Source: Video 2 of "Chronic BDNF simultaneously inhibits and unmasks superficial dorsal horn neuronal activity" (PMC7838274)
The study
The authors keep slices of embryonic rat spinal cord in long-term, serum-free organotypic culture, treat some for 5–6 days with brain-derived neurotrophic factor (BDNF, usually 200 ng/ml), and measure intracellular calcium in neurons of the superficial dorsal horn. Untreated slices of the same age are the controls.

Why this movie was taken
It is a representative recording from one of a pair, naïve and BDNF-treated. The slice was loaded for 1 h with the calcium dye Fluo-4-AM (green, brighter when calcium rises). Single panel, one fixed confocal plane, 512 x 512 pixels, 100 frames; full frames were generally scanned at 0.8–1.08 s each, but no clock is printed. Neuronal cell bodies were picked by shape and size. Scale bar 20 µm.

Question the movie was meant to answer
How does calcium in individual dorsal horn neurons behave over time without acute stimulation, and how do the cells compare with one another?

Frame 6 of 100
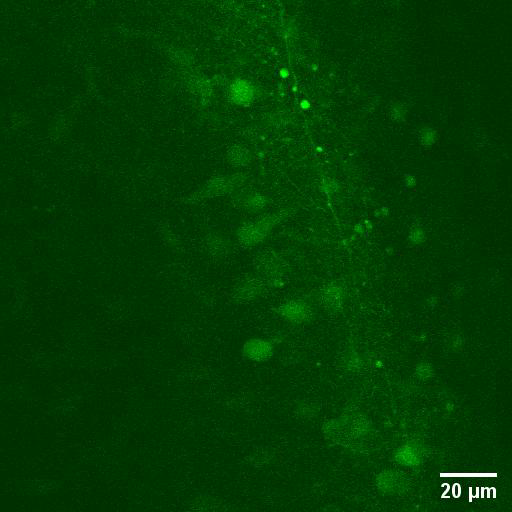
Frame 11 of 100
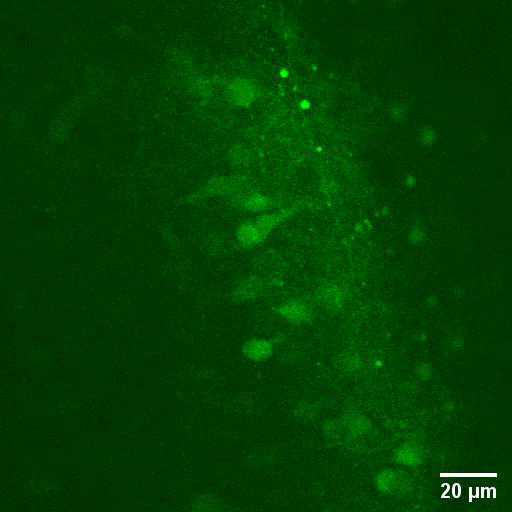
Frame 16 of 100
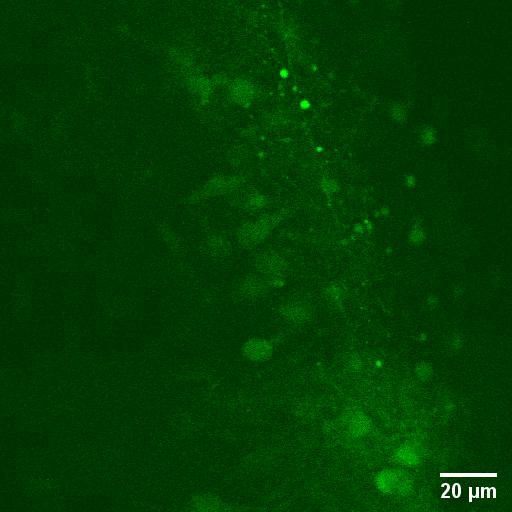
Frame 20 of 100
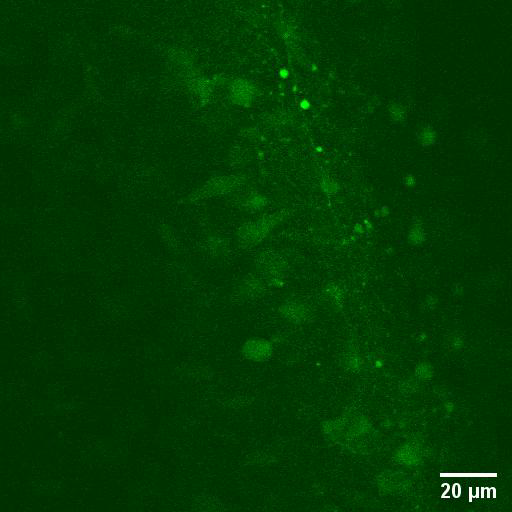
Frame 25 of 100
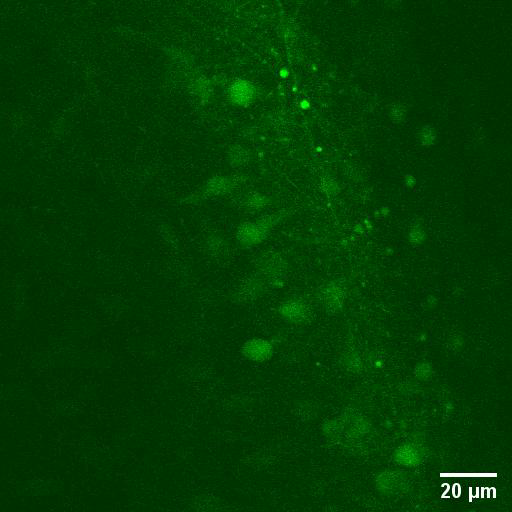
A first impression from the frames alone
Burst size depends on the rest before it, but does not clearly predict the rest after it. The rises at frames 46-47 and 82-83 follow five-frame gaps and are smaller. Those at 41-42 and 99-100 follow long gaps and are larger. The notes report a correlation of about 0.85 over the eleven ordinary gaps, with no clear link to the following gap. Inference: bursts stop at a similar depleted state but start from varying degrees of recovery, as synaptic depression or slow recovery of excitability would produce. Calcium reaches baseline well before most bursts, so residual calcium is unlikely to be the controlled variable.

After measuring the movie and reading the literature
Longer rests give bigger spinal calcium bursts
In one cultured spinal cord slice, thirteen calcium bursts shared across the field were larger after longer rests and did not clearly predict the next rest, a rule already known from other bursting nerve networks; the cause was not tested.

First, the limits. This is one slice with twelve gaps. The paired movie has no field-wide bursts, so repetition could not be tested, and evoked bursts, release changes and electrical recording are absent, so the cause is untested.

What is seen: neurons brighten together thirteen times in 100 frames. The laser scans downward, so a burst starting mid-frame shows as a horizontal edge, dating each onset within a frame. I fitted each soma's transient with its own delay and decay. Pooled size follows the preceding gap at r=0.83 over eleven ordinary gaps, 0.88 with the long one, close to the reader's 0.85. The following gap gives -0.33 (interval -0.78 to 0.33). Six of eight somata are individually significant; the tapering neuron and the upper member of the lower pair are not. Of 40 automatically chosen sites, 39 are positive for the preceding gap and 25 significant; for the following gap one is positive and none significant.

The reader's refuter was loss of the relation after scan-delay correction. Correction strengthens it, and simulated constant bursts do not produce it. Background subtraction, decay samples and neuropil agree.

One check weakened the claim. Among the five gaps of 7-9 frames there is no trend, and gaps above seven without the longest give r=0.54, n=6, p=.27. The data contrast short, middle and long rests; they do not trace a recovery curve, and the fitted eight-frame constant is loose.

The best reading, inferred, is depression during a burst and recovery after it, about 65%. A common end state is weakly supported, because it rests on an absent correlation. Block by TTX and glutamate antagonists in the paper shows that spikes and transmission are needed, not which process recovers. The reader called residual calcium unlikely. It remains possible at about 20%: it is 8-13% of peak before the two shortest gaps and collinear with gap. Against it, size still follows gap after removing residual (partial r 0.54), and the largest bursts follow the longest rests.

The paper does not report the relation in its text, six figures or supplement legends; supplement images could not be displayed.

The rule is established. Cortical cultures show it with the same interpretation and an evoked test, CA3 and others are reviewed, and chick spinal episodes follow the previous interval. Only the preparation is new.

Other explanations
(1) Intrinsic slow recovery (after-hyperpolarisation, sodium pump, channel inactivation), about 35%, counted within the 65% above: same predictions, inseparable here.
(2) Residual calcium, dye nonlinearity or calcium-dependent inactivation, about 20%. For: residual is 13% and 8% of peak range before the two shortest gaps, collinear with gap (r=-0.81), and low-residual bursts alone (gaps >7, no long gap) show no significant relation (r=0.54, n=6). Against: dropping the two shortest gaps (and a missing first one) leaves r=0.79, p=.01, n=9; partial r of size with gap given residual is 0.54, with residual given gap -0.25; the two largest bursts follow the two longest rests, with residual near zero.
(3) Neuropil or out-of-focus light imposing one trend, about 5%. Subtraction leaves r=0.84.
(4) Scan-phase artefact, about 3%. Correction strengthens r; null simulation gives -0.22.
(5) Variable termination with fixed start threshold, about 3%. Predicts a positive following-gap relation; 1 of 40 sites positive.
(6) Chance or an unrepresentative stretch of one slice, about 4%. Permutation p=0.0007, but no replicate.

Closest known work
NEAREST: PMC3240185 (opened), Weihberger et al. 2011, rat cortical cultures. The preceding interval best predicts network-burst length, read as depression to a low threshold then recovery; evoked response length rises as A(1-exp(-alpha t)). Same rule, same interpretation, and already the evoked-delay test the reader proposes. Differs: cortex, electrodes, burst length.
PMC4837393 (opened), Lombardi et al. 2016: reviews networks, including CA3, where burst size follows the previous but not the following interval; cites dissociated rat spinal cultures where the following quiet time does correlate; own cortical slice cultures show both, the preceding stronger.
PMC2857860 (opened): chick spinal episode duration is regulated by the previous interval, with slow network depression. Tabak et al. 2001 (PMC6762295) could not be opened.
PMC1855078 (opened): slow depression proposed for chick episodes.
PMC3795681 (opened): adaptation sets intervals, but isolated network spikes are nearly all-or-none.
PMC12206439 (passages): dorsal horn population bursts; no size-interval relation in those passages. PMC5665536 and PMC7198714 opened with nothing relevant found.
LEFT AS NEW: only the preparation, one dorsal horn organotypic slice (probably BDNF-treated) seen by calcium imaging. No such report found in 10 searches.

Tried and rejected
Raw peaks: blurred by scan phase. Fixed-kernel pixel map: a blue band at rows 320-400 gave r .66-.67 when strips there were refitted with free kernels, so the band is most likely kernel mismatch. PairU's exception survives a double-exponential fit (.38) and background subtraction (.36). Size-to-size serial correlation -0.36, p=.26. A decay-sample estimate failed for missing samples at the last burst and was rerun. Added on review: 40 automatic sites, residual-calcium partial, restricted-gap tests; the restricted-gap test came out weak and lowered my confidence. My earlier draft said 12 searches; it was 10.

